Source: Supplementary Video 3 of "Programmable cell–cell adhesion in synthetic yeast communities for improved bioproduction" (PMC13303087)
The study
The authors build budding yeast (Saccharomyces cerevisiae) strains lacking seven native flocculation and agglutination genes (background 007Δ), add back chosen adhesion proteins, and combine them with pairs of auxotrophic strains that can exchange missing metabolites, to test how adhesion and cross-feeding affect growth, patterning and production.

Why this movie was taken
It is the trp2Δ–trp4Δ pair without the added adhesion gene FLO1, for comparison with the same pair expressing FLO1. Both strains are tryptophan auxotrophs. Green cells are 007Δ trp2Δ expressing sfGFP (cell 1); red cells are 007Δ trp4Δ expressing mRuby2 (cell 2); the colours mark strain identity. The two cultures, each at OD600 0.2 in synthetic minimal medium, were combined for 1 h, placed in a dish under a sealed coverslip and imaged by confocal microscopy (20× objective) at 30 °C. Single panel; images every 30 min over 36 h according to the paper. No clock or scale bar is visible in the frames supplied.

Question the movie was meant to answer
How are the two strains arranged relative to each other, and does the number of cells of each colour change over time?

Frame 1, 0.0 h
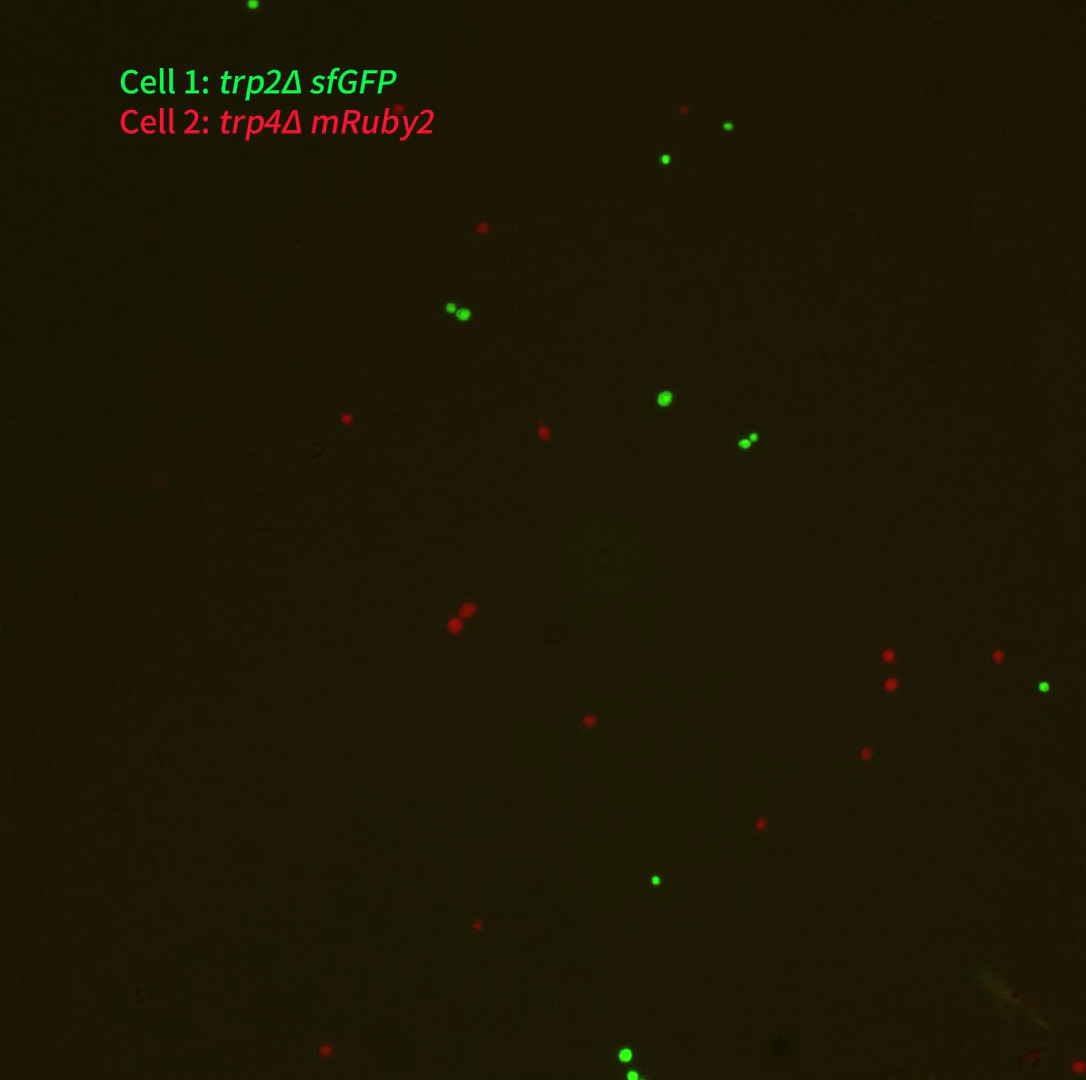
These two yeast strains each lack a different step of tryptophan synthesis, so in medium without tryptophan neither should sustain growth alone. Trp2, part of anthranilate synthase, makes anthranilate from chorismate; Trp4 then joins anthranilate to a phosphoribosyl group. A trp4Δ cell can therefore still make anthranilate, and probably overproduces and leaks it, because low tryptophan relieves feedback inhibition of Trp2. A trp2Δ cell that takes up anthranilate can complete the pathway, but trp4Δ benefits only if some of the resulting tryptophan escapes. Both metabolites must cross the shared medium, where distance and dilution limit what a partner receives. With native flocculation genes deleted and no FLO1 added, nothing should bind the partners together, so the movie tests whether exchange between unattached cells can support growth.

At the start the community is sparse and unaggregated: roughly a dozen sfGFP-marked trp2Δ cell bodies and sixteen mRuby2-marked trp4Δ bodies lie scattered, mostly many cell diameters apart. The few touching pairs share one marker, and several pair a large body with a smaller one, consistent with mother and bud. Those buds may date from before mixing, so they do not show cross-fed growth. No contact between strains is visible, despite the hour of co-incubation.

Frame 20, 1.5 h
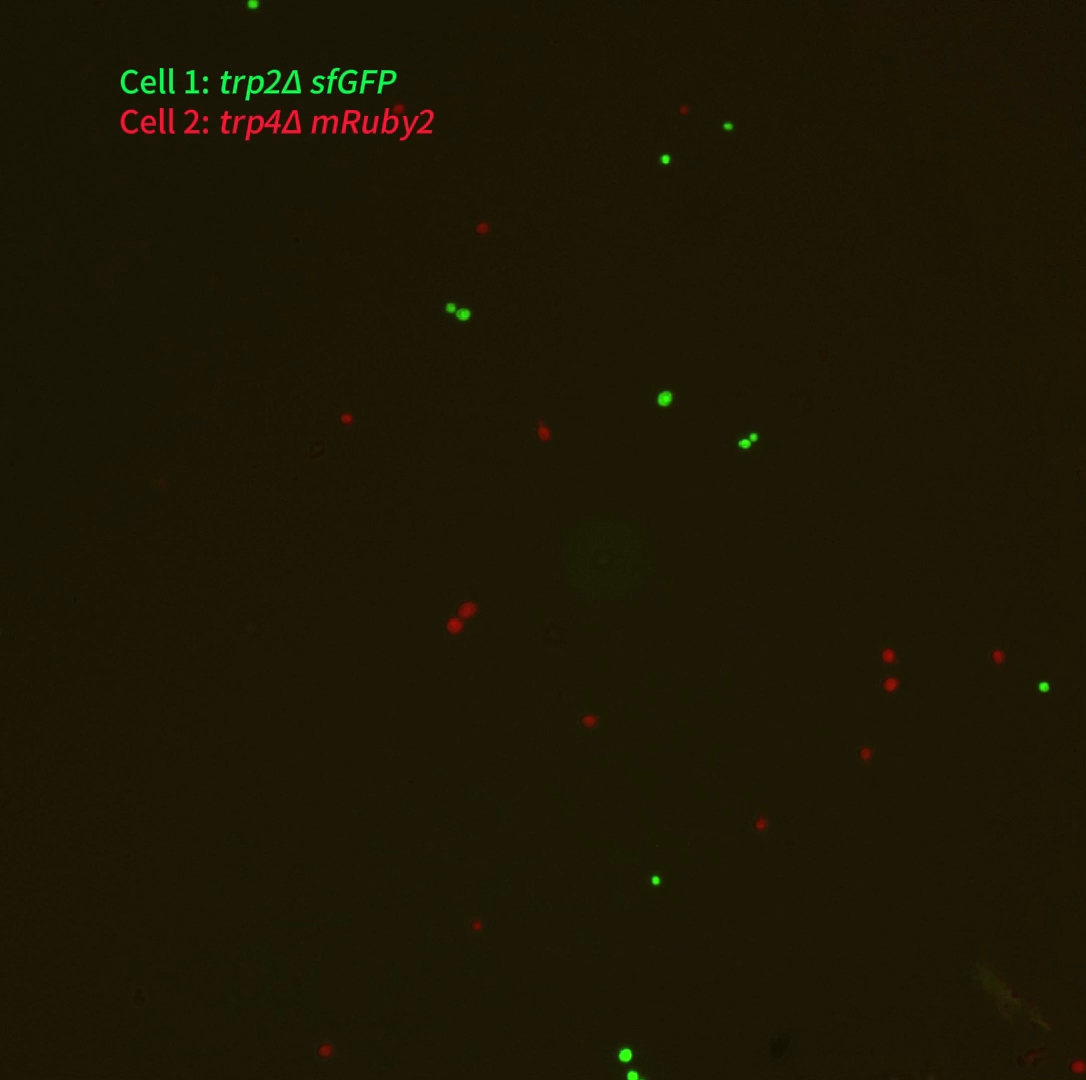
No time has yet passed for these cells: the file is still holding its opening image, so the 1.5 h label is not elapsed time. Every sfGFP-marked trp2Δ and mRuby2-marked trp4Δ cell is identical to the start, down to the tilt of each pair, because it is the same exposure. The absence of new buds here is therefore no evidence of a lag or of starvation, and the large-and-small trp2Δ pairs remain untested as signs of growth.

What should matter once real time passes is how soon tryptophan runs short. In yeast, uncharged tRNA activates Gcn2, which lowers translation initiation, and starved cells tend to pause in G1, but tryptophan carried over from the preculture could delay that.

Yeast cannot swim, so partners that settled apart should stay apart, and any anthranilate or tryptophan exchange must cross the gaps through the medium.

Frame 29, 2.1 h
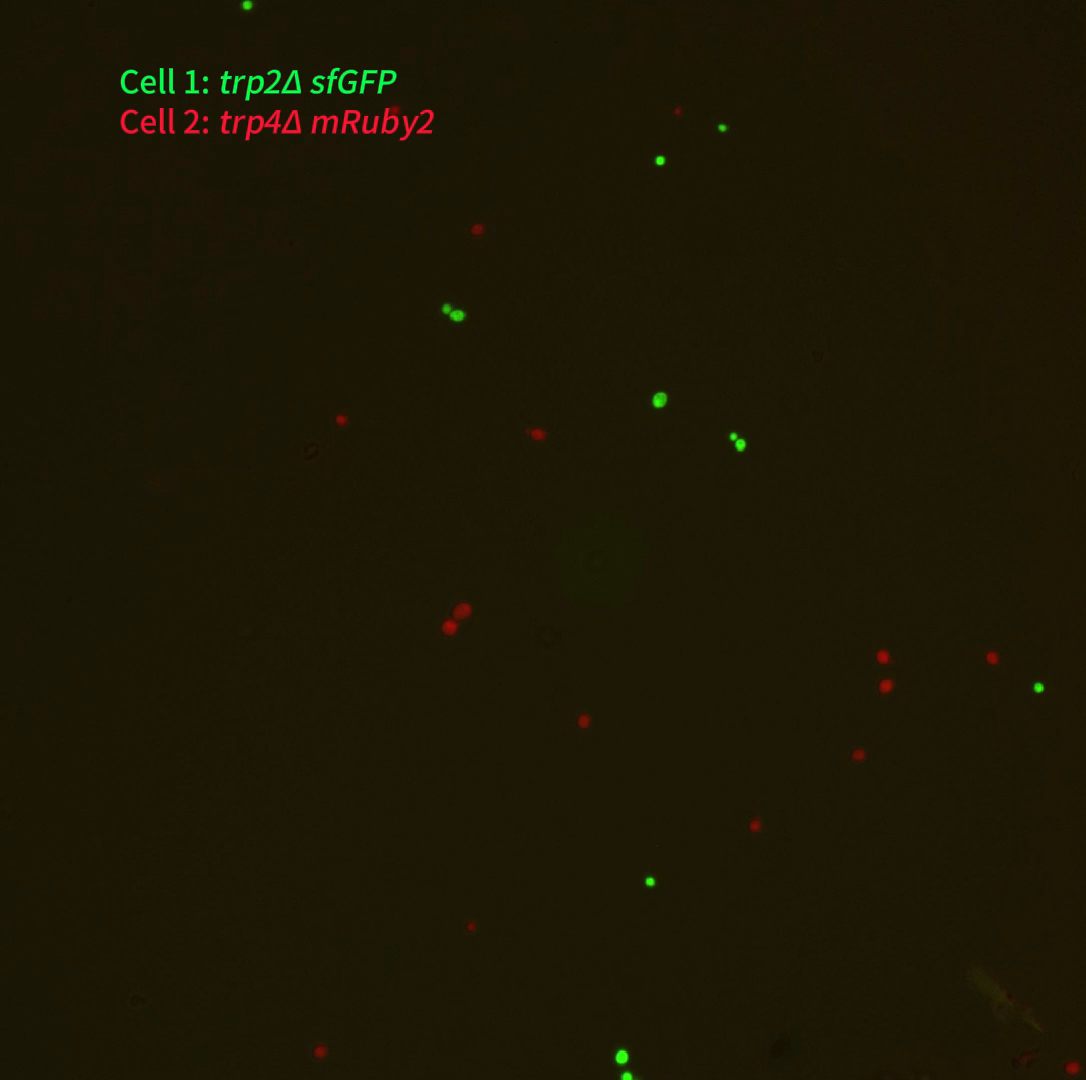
The community adds no cell bodies of either strain, and none of the buds clearly enlarges, as expected so soon after the start. This is only the second image: the file contains 73 different images, matching one every 30 min for 36 h, so about half an hour has probably passed, a fraction of a yeast cell cycle. Neither a lag nor tryptophan limitation can be inferred yet.

What changes is orientation. One sfGFP-marked trp2Δ pair swings by roughly a quarter turn, carrying its small body around the large one without separating. A tapered mRuby2-marked trp4Δ cell turns in a similar way, and its thin projection comes to point elsewhere. The whole field also shifts together, so a nudge to the dish may have turned loosely settled cells, though thermal motion or slight fluid movement over half an hour would do as well. The pair turning as a unit supports a mother and bud still joined by their shared wall, since the flocculins that might otherwise hold them are deleted. The cells do not travel, so the strains come no closer together.

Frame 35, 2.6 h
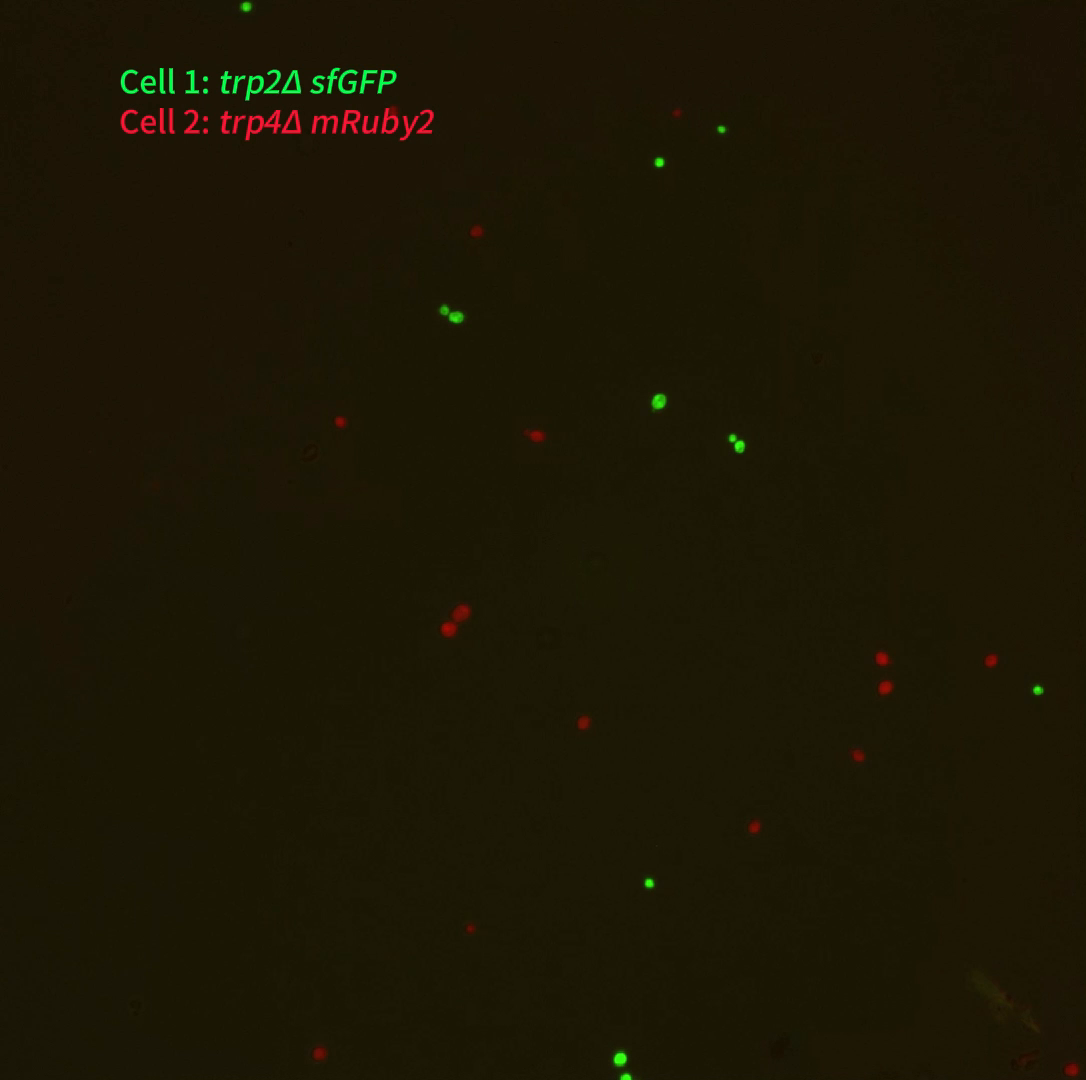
After only about one hour of imaging, the trp2Δ strain shows a possible first sign of growth: a faint sfGFP-marked nub sits against the edge of the largest single cell. It is too small and dim to call a bud until it persists. No other trp2Δ cell and no trp4Δ cell has changed, and so early this is within ordinary timing after transfer rather than a stall. The trp2Δ pair and the large tapered trp4Δ cell now hold their orientation, so their earlier turning was not continuous.

The partners remain apart, but slow travel of metabolites is unlikely to limit them much. If these cells are of typical yeast size, the gaps between strains are roughly tens to a hundred micrometres, which a molecule as small as anthranilate should diffuse across in seconds to tens of seconds. Dilution is the likelier obstacle, because whatever a few scattered cells leak spreads through a much larger volume of medium. The retained sfGFP and mRuby2 suggest the cells are intact, but these stable proteins can persist without new synthesis, so their signal does not show active metabolism.

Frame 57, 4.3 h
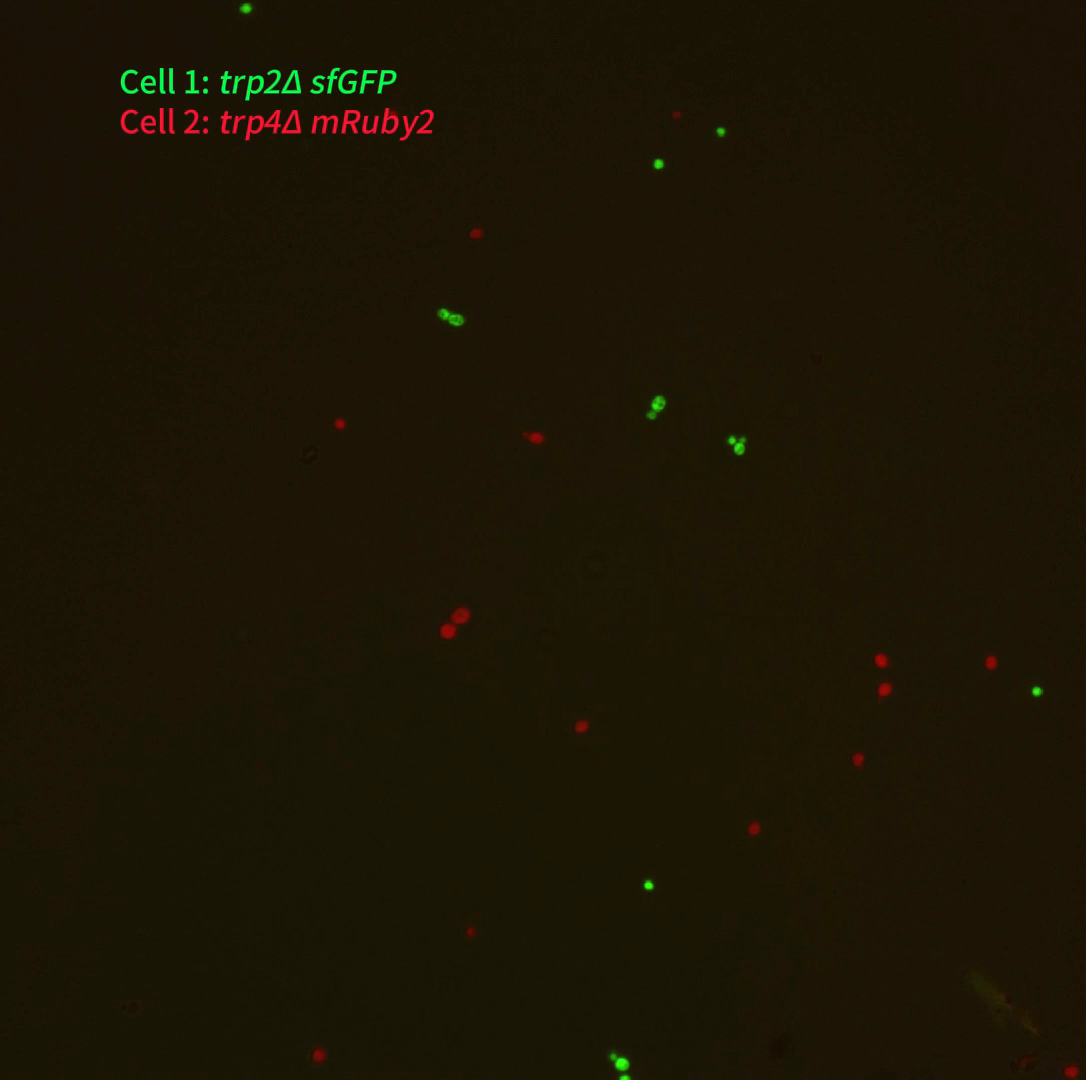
The larger trp2Δ cells are budding, which means they have passed Start and have enough amino acids to build new surface and cytoplasm. The largest single cell has a clear sfGFP-marked bud by the 3.1 h label, and by about 3.5 h the mother in one pair gains a second small body and a third large cell has a new bud. At one image per 30 min these correspond to roughly 1.5–2 h of imaging, so the delay is an ordinary lag and needs no starvation to explain it. Yeast normally finishes one division before budding again, so the pair's older small body is probably already a daughter that has not come apart. Dark areas inside several cells are probably vacuoles, which exclude cytosolic sfGFP.

Small single trp2Δ cells do not bud, which fits size control at Start. Among the trp4Δ cells, the lower of two neighbouring ones shows a faint nub by 4.0–4.3 h, possibly a first bud, so the onset may not be strictly one-sided. Leaked anthranilate could favour trp2Δ, and it would have to arrive through the medium because no partners touch. Stored or carried-over tryptophan could also pay for one round in either strain, so only repeated divisions would favour cross-feeding.

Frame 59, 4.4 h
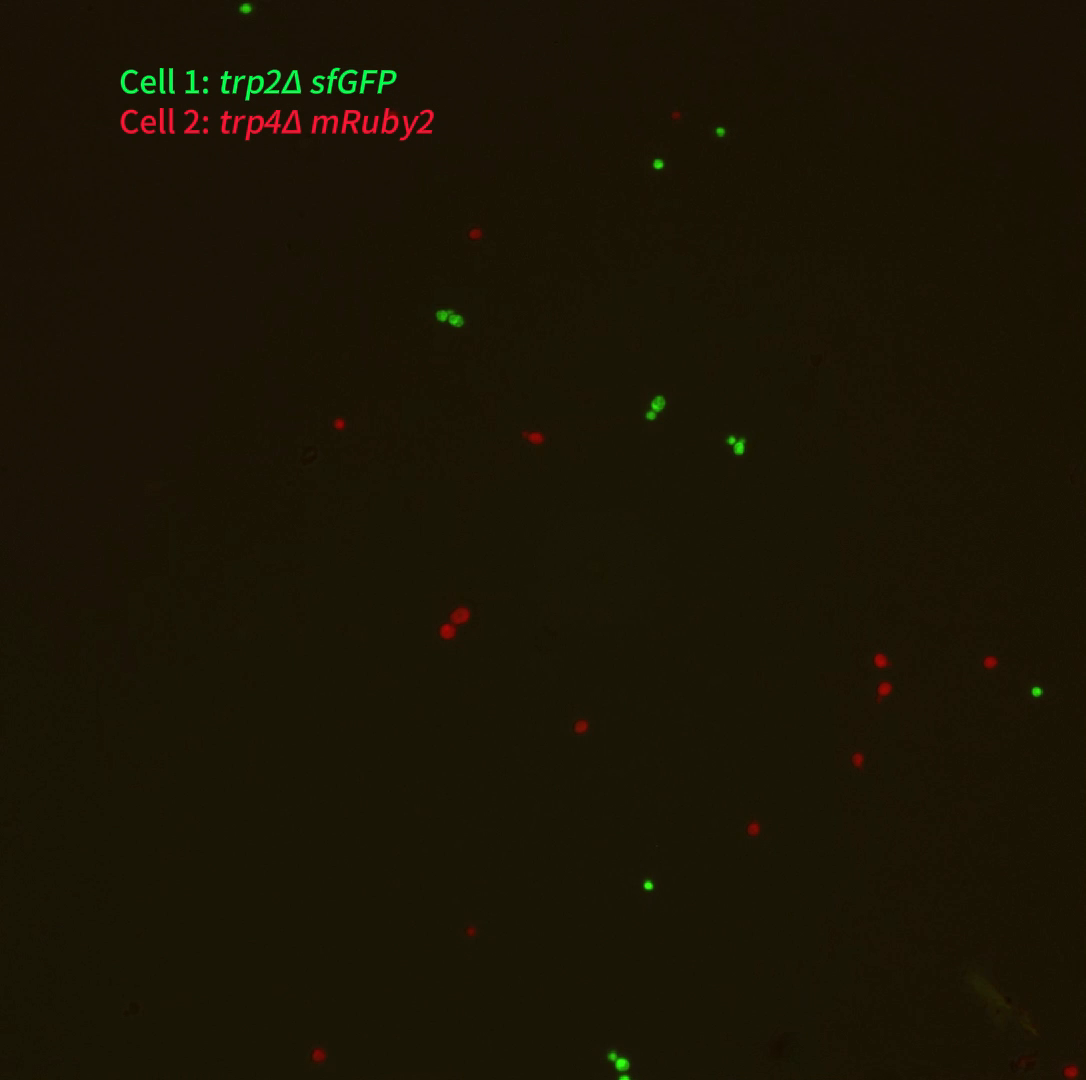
Both strains now carry growing buds. One trp4Δ cell, the lower of two neighbours, has a distinct small mRuby2-marked body where only a nub showed at 4.3 h, and the signal there has roughly doubled. A trp4Δ cell cannot make tryptophan, so this bud must draw on stored or carried-over tryptophan, or on tryptophan escaping from partners; one small bud does not need much, so carry-over is enough.

The trp2Δ cells carry their budding round forward, and a fourth group joins in. In one touching trp2Δ pair, a small sfGFP-marked body now shows in the notch where the two cells meet. If it is a bud, its place fits axial budding, in which haploid yeast build the next bud beside the last division site, marked by landmark proteins such as Bud3 and Axl2. The buds on the largest trp2Δ cell and on the budding cell at the field's lower edge look rounder and brighter, as they would while secretion and cytoplasm are directed into them. The images are probably half an hour apart, long enough for this to be real growth, though a small focus change contributes because vacuoles are also less distinct.

The strains remain apart, so cross-feeding and stored tryptophan are still not distinguished.

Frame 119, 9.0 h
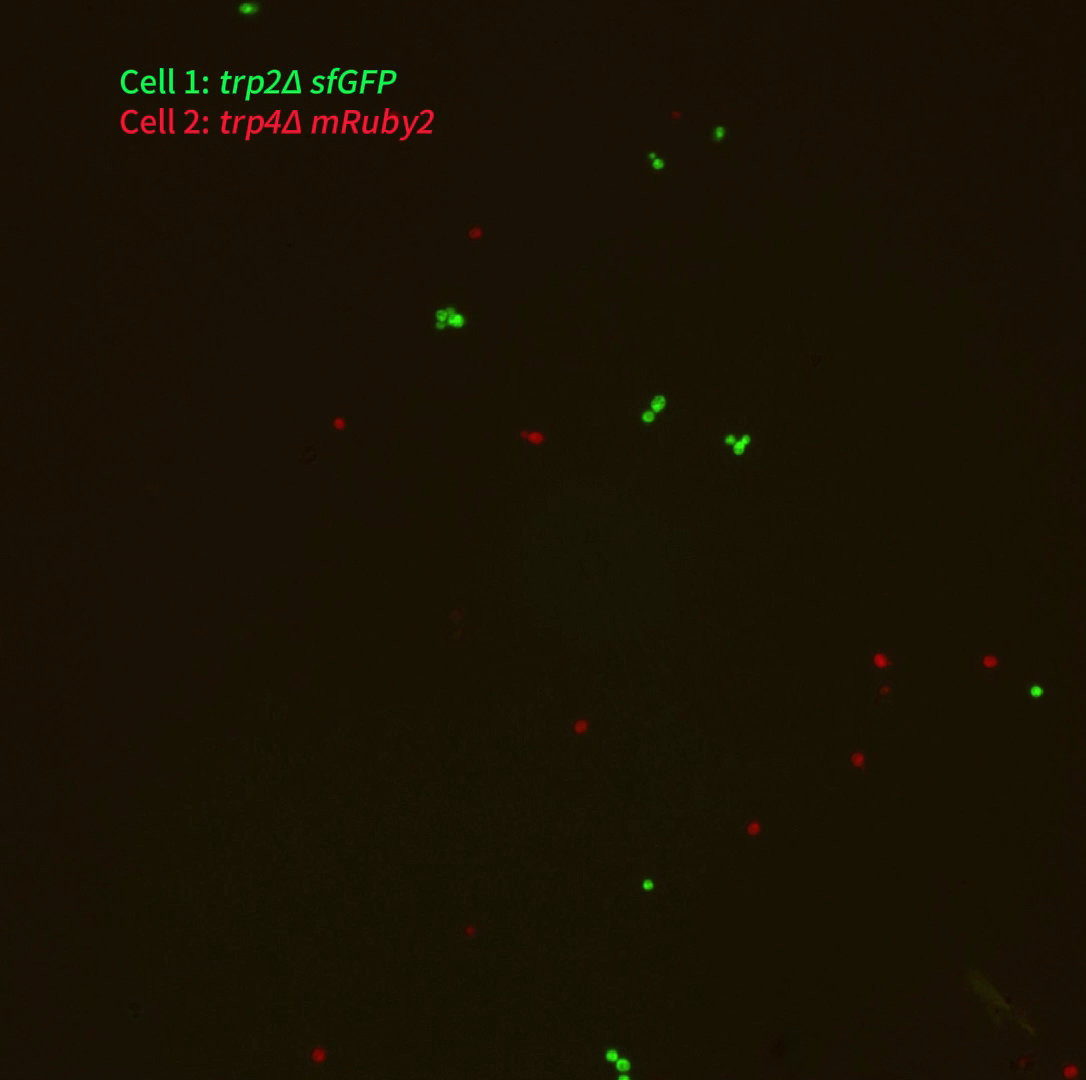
The strains now diverge: trp2Δ cells keep building buds while some trp4Δ cells lose their cytoplasm. The notch bud in the touching trp2Δ pair persists, and by about 5.4 h that group has a fourth small body. Buds on the largest cell and at the field's lower edge enlarge; the largest cell's bud fills out quickly at first and then slowly, taking about six and a half hours from its appearance, against one to two in well-fed yeast. A small single cell also buds by about 8 h, as size control predicts if it grew slowly. Limited tryptophan probably sets this pace.

The one clearly budding trp4Δ cell fails before it can divide. Its bud grows steadily until about 6 h, then mother and bud lose most of their mRuby2 together, in the same half-hour step as one of the two large touching trp4Δ cells; the second large one follows by 9.0 h. Faint remnants in place favour rupture over drifting away, and loss of mother and bud together fits a shared cytoplasm. Starved auxotrophs are known to lose viability, but light damage is possible. Most intact trp4Δ cells brighten early in this interval, so they were making, or at least maturing, mRuby2 rather than fading. Rupture could release nutrients, though trp2Δ budding began earlier.

